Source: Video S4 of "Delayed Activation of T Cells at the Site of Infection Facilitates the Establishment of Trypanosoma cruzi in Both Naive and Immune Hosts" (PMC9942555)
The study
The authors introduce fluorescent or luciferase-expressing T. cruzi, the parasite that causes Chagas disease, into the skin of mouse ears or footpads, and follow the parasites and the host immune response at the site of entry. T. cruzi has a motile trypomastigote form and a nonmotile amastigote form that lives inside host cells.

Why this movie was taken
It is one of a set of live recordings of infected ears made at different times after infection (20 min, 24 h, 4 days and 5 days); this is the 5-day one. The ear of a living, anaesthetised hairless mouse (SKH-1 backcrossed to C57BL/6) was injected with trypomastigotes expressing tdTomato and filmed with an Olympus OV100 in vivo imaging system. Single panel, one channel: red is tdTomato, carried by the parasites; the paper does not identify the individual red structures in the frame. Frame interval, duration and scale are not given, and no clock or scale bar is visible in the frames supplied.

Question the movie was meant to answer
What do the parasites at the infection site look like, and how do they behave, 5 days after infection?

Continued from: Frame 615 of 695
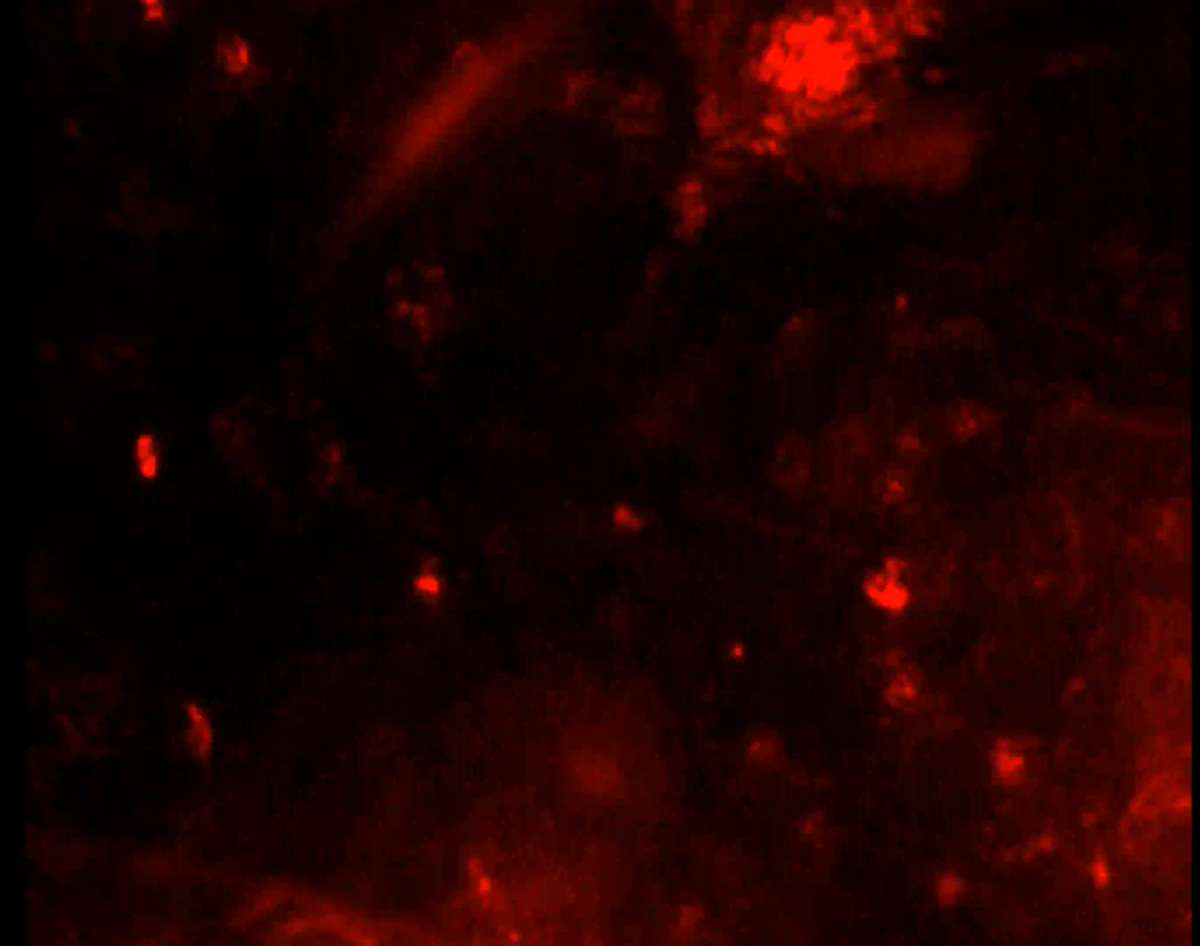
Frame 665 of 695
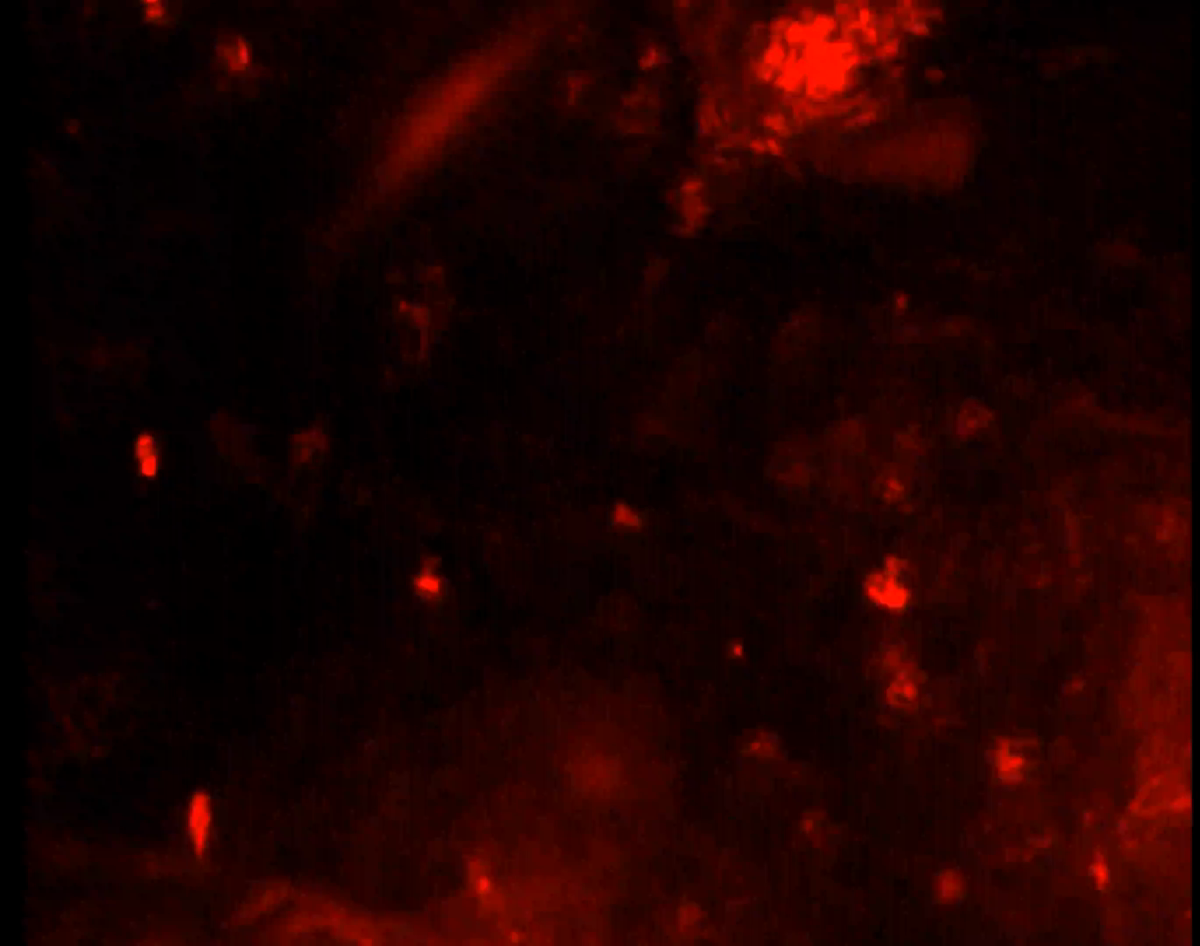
The trypomastigote-like parasite carries its retreat on almost straight down, covering nearly one and a half body lengths. It advances throughout, faster in the second half, with no long stall. That is steadier than its approach to the two-lobed body and suggests a more open path through the matrix, though the matrix itself is not visible.

The parasite changes shape as it goes. Its leaf-like body thins at the front while the rear flares and briefly looks forked, then it becomes a narrow blade and ends as a short, bright spindle. A flattened cell rolling while its flagellum pulls would explain this, with focus adding to the final brightness. The fork resolves into one body, so it is not division.

The dim patch to the right of the two-lobed body brightens, shifts up and left, and changes outline. Since the bright clusters keep their sharpness, this favours a mobile host cell carrying parasite material, though movement of that cell in depth may contribute. The two-lobed body and bright clusters stay put.

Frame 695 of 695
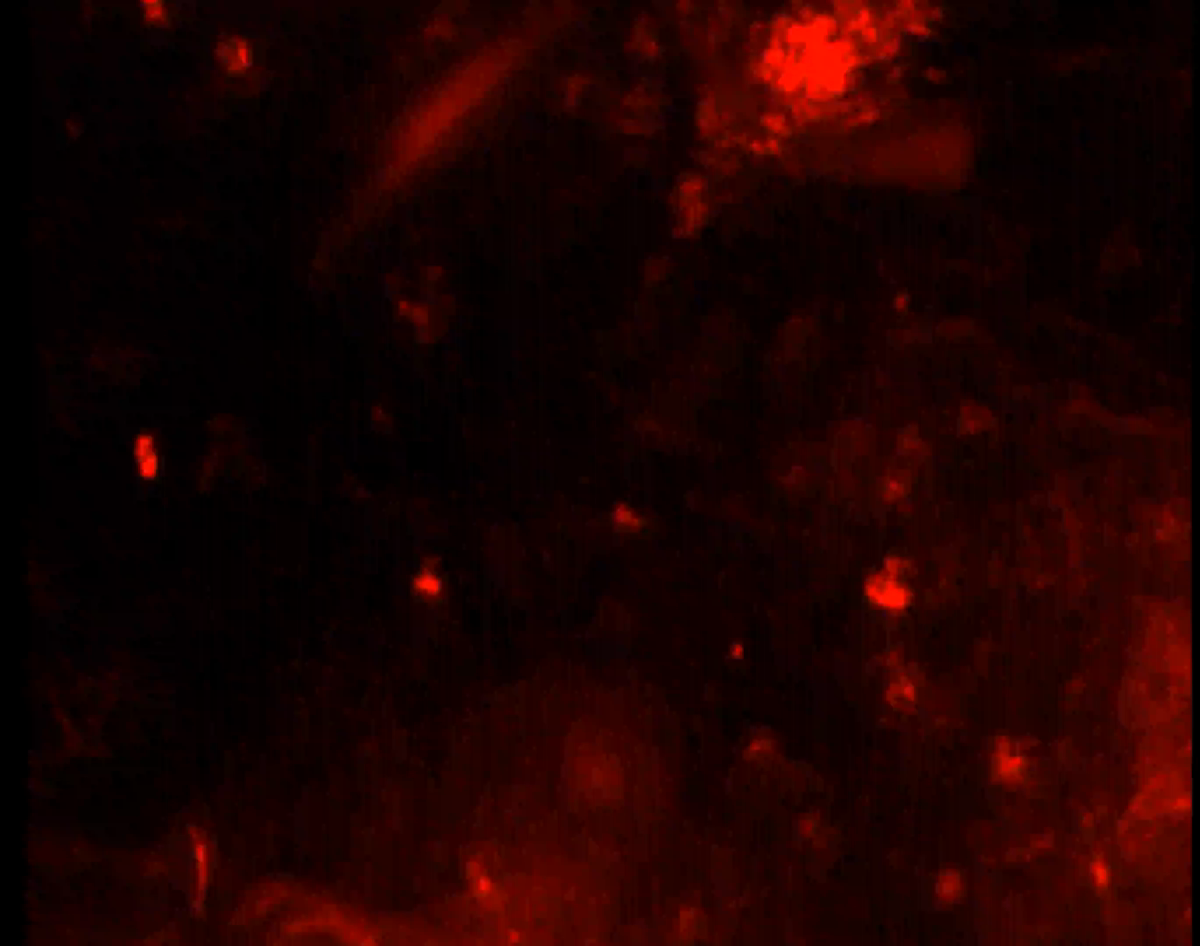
The trypomastigote-like parasite keeps migrating downward, gaining a little over half a body length at a somewhat slower pace than before. The front thins first while the rear stays broad and bright, then the whole cell becomes a long, dim, slightly curved blade. A flattened cell rolling edge-on as its flagellum pulls would explain this, though partial loss of focus could add to the dimming.

As the dim patch right of the two-lobed body fades, a compact spot appears abruptly above and to its right, stays almost in place and dims. The rest of the field stays sharp, so host cells carrying parasite material and moving through the focal plane could explain both, whether one cell or two.

The two-lobed body and bright clusters have held still throughout, so this skin contains one clearly migrating parasite among probably settled ones. No division, entry or release was seen, so whether the migrating parasite recently left a host cell remains unknown.

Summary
Five days after infection, this skin holds *T. cruzi* in at least two behavioural states. One slender, flexible parasite migrates alone, while the other bright tdTomato bodies, including a two-lobed body and several compact clusters, hold their positions from frame 1 to 695. No time scale is given, so frames are the only clock; each exposure is held for five or six frames, so holds that short are not pauses.

The moving cell travels up through the tissue at an uneven pace, with a tight S-turn by frame 187. It then slows to a near-stall and creep for about 200 frames (roughly 250–445), ending beside the two-lobed body. It accelerates as it rounds that body's lower end (451–497), reverses course and retreats (525–695) at a fairly even pace, several times that of the creep and easing only at the end. At the turns the thin front generally leads and the bright rear follows, including during the reversal, so the parasite turns around rather than backing out. This fits a trypomastigote pulled by a leading flagellum through resistant matrix, although neither flagellum nor matrix is resolved. Its changes between leaf and blade probably reflect a flattened cell rolling, with focus contributing. The stationary clusters are probably amastigotes inside host cells, which are themselves unlabelled. No entry, exit or division was seen.

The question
The movie answers partly. On behaviour it is fairly clear: one parasite actively migrates, as comparison of frames 1, 271, 451, 553 and 695 shows, while the two-lobed body and brighter clusters stay put in the same frames. On appearance, the migrating parasite is slender and bends, as expected of a trypomastigote; most other bright bodies are short, rounded or clustered, as expected of amastigotes. The companion 20-minute recording shows many small bodies moving, and the 4-day one shows granular clusters holding still with no such migration, which fits this reading. Stage and intracellular location remain inferences, because no host-cell or stage marker is present and some signal may be autofluorescence. A stationary body could also be a trapped or dead parasite. One moving cell cannot give the motile fraction, and absolute speed cannot be measured.

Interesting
1. The migrating parasite covers about twelve body lengths but ends only about two from its start. It may search locally, or matrix may redirect it. African trypanosomes caught in artificial collagen networks often reverse their flagellar beat and swim backwards (PMC3499580); this parasite loops around instead. I am confident of the path, unsure of the cause. Tracking many parasites with collagen imaged by second-harmonic generation, and comparing them in gels of different density, would test this.

2. The parasite creeps up to the two-lobed body, bends around it and speeds away without visible entry. This could be contact with a host cell, an obstacle, or chance passage at another depth. In culture, trypomastigotes near mammalian cells tend to explore smaller areas but swim faster (PMC7522242), so the slow approach here is only a partial match. Confidence in any interaction is low. Fast three-dimensional imaging with labelled host membranes, repeated over many encounters, would separate these.

3. Faint tdTomato patches appear, shift, change shape and vanish throughout the movie, for example near the upper left (333–345 and 423–463) and to the right of the two-lobed body (603–671). The bright clusters hold their sharpness meanwhile, so a focus change of the whole field is unlikely; separate host cells, perhaps leukocytes carrying parasite material or autofluorescent ones, moving through the focal plane fit better. One faint patch beside the two-lobed body persists and is probably a fixed feature. Confidence that they are mobile cells is moderate, in their identity low. Reporter mice with labelled neutrophils or macrophages, imaged as z-stacks alongside uninfected ears, would test it.

